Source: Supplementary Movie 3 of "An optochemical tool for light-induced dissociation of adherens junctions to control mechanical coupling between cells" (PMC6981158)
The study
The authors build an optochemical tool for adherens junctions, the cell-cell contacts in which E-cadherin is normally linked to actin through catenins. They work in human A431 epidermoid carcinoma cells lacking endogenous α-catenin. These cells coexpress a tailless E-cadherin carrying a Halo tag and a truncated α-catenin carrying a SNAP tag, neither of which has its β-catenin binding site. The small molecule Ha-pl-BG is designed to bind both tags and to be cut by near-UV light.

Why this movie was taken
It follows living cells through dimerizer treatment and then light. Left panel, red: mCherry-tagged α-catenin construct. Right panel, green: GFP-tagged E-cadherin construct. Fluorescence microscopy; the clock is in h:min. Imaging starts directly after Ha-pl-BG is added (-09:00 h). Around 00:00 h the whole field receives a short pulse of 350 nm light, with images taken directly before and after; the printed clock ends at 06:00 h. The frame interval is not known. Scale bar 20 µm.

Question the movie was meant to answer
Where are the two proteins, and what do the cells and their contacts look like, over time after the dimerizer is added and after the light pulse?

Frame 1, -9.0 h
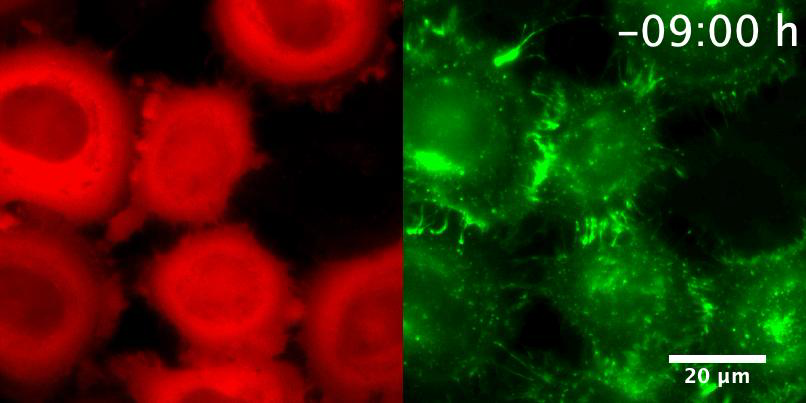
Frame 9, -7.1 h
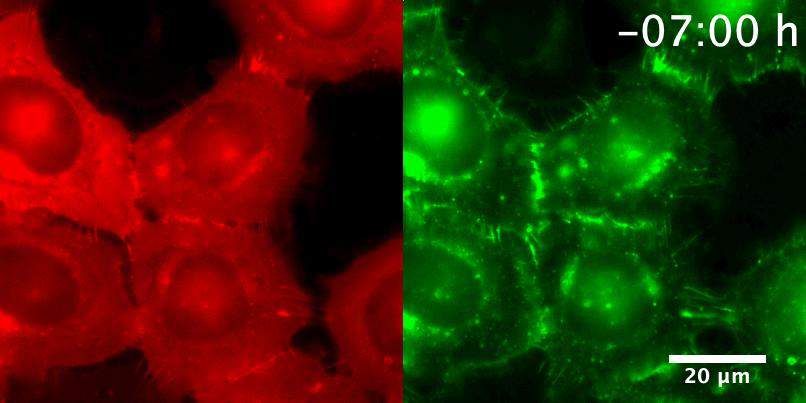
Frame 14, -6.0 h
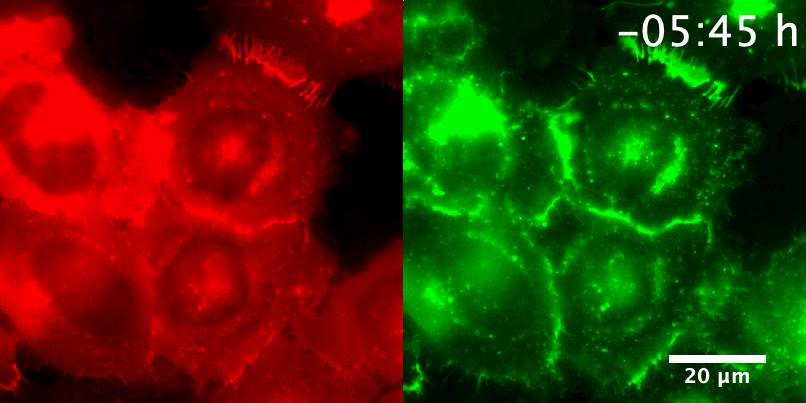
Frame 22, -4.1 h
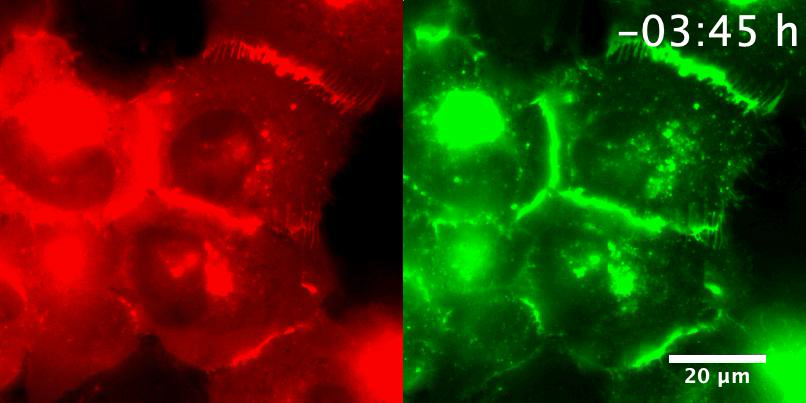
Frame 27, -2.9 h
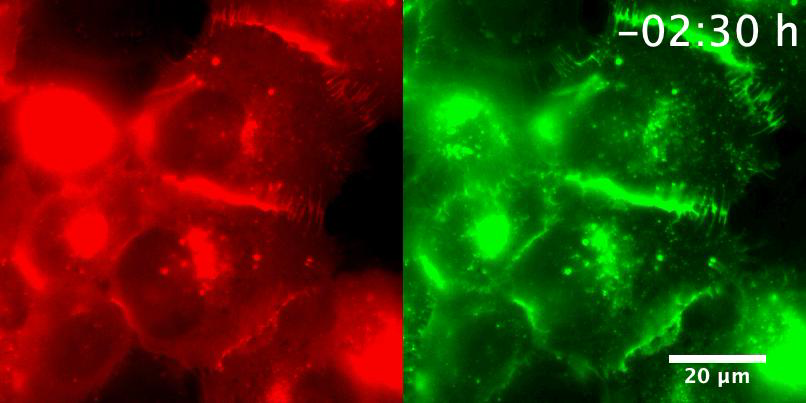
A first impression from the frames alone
Cutting the link does not return E-cadherin to its starting state: contacts keep a history. Seen: before coupling, tailless E-cadherin forms thin, ragged finger combs. After the cut it forms dense clumps, a long line (01:15), thick rods (02:45-04:00) and a band that re-forms from two pieces (04:15 onward). These last for hours with no α-catenin border. Molecularly the two states should be similar, since both lack the link. Inference: a period of actin linkage may concentrate cadherin above a density at which ectodomain cis/trans clustering sustains itself, so the contact keeps a memory of having been linked. Alternatives are greater membrane overlap left by the former junction, folded membrane, a small uncut pool, or higher cadherin levels after hours of culture.

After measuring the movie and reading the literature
Cadherin remnants after unlinking: mostly already-reported tethers
After the link between E-cadherin and α-catenin is cut, bright E-cadherin clumps and threads stay between a few cells for about four to five hours, but the same paper already shows such remnants as tethers, and cells not yet linked can make clumps about as dense.

The decisive test is missing: no movie follows never-linked cells of the same age and light. The nearest substitute came out against a clean history effect. In Movie 4, contacts in the first frames, before visible linkage, are nearly as dense per length as the after-cut contacts here (1084 against 1197; 6 and 21 contact-frames), though display scale may differ and perinuclear signal enters some boxes.

Within this movie the contrast is real but moderate. With equal boxes, 3 contacts before linkage and 4 after the cut in one field, E-cadherin is about twofold higher after. My first measurement gave a larger gap because its boxes were unequal. One early contact is already a dense clump at frame 1, so 'thin combs before' is too simple. After-cut signal persists without an α-catenin border, and in the central contact it lasts about four and a half hours before the cells part. Its frame-to-frame persistence is above the pre-linkage value but no greater than in linked contacts. The light is not the cause: the same pulse leaves the uncleavable control unchanged.

The rods are tethers. They bridge gaps, carry faint cytosolic red, and the main one breaks at 04:15-05:30. Two pieces at the left do join into a band at 04:15, but widefield cannot tell joining from a tether turning or refocusing.

The source paper reports most of this. Uncoupled cadherin stays clustered, and remaining E-cadherin lies mainly in tethers. Fig. 3 shows E-cadherin outlasting α-catenin in a kymograph, and Fig. 4b plots a higher peak after the cut than at -9 h. Fig. 4c offers an ordinary kind of history: desmoplakin gathers only once junctions form and stays in tethers, so the two states need not be molecularly alike. Its no-dimerizer cells also show thick E-cadherin clumps.

Seen: carry-over of signal across the cut, loss of α-catenin, tethers, eventual separation. Untested: whether desmosomes, membrane geometry or ectodomain clustering holds the cadherin. I favour leftover junction drawn into tethers (about 50%, inference), with ordinary variation next (35%). The nearest other paper, PMC4728362, finds that the tail is needed for specific immobilisation, which argues against self-sustaining clusters. What remains new is a lifetime in one field and an unproven idea, so I score it low.

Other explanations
No true history: ordinary variation between contacts, cell spreading, overlap or membrane folding (about 35%). For: Movie 4 early contacts 1084 per skeleton pixel against 1197 after the cut; dense clump at frame 1; thick clumps and bars in the Fig. 4c 'No dimerizer' panel. Against: Fig. 4b, n = 45 profiles, peaks higher after than at -9 h, although the s.d. bands overlap.
Self-sustaining ectodomain clusters (about 8%). For: mean excess in the central contact rises from 105 to 135-144 after the cut, and the paper says uncoupled cadherins tend to stay clustered. Against: PMC4728362 finds that the tail is needed for specific immobilisation; compaction by retraction would also raise density.
Uncut pool (about 4%): no α-catenin border, dimer band gone on the blot; a small pool is not excluded.
Higher cadherin level or scaling (about 3%): whole-field green is 61-63 early and 60-66 from frame 42 on.

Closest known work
Nearest, opened: PMC6981158 (the source). Same: retained clusters and tethers after the cut, higher peak than at -9 h. Left as new: only the timing (one central contact, about 4.5 h) and the unproven memory idea.
PMC4728362 (opened passages): cis, trans and tail interactions all needed for specific immobilisation; mutants at steady state, no acute cut; argues against the memory idea.
PMC10562482 (opened passages): opto-E-cadherin, reversible ectodomain switch; it does not cut the actin link.
PMC7505656, PMC9299298 and PMC8983532 (search abstracts only): cis clustering, clustering model with actin, desmosome hyperadhesion.

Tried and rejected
Unequal contact boxes exaggerated the gap and were replaced by equal boxes and per-length values. Bleaching or a direct light effect was rejected with Movie 4, residual α-catenin at the border by red excess, and rising level or scaling by whole-field green. Whole-field object counts mix in perinuclear blobs. A first persistence script gave no output and was rerun. Cannot be run here: never-linked live cells of equal age and light, varied linkage time, FRAP, ectodomain mutants, desmoplakin loss. Movies 2 and 5-8 were not opened; from their descriptions they show phase contrast, migration or traction, not E-cadherin density.

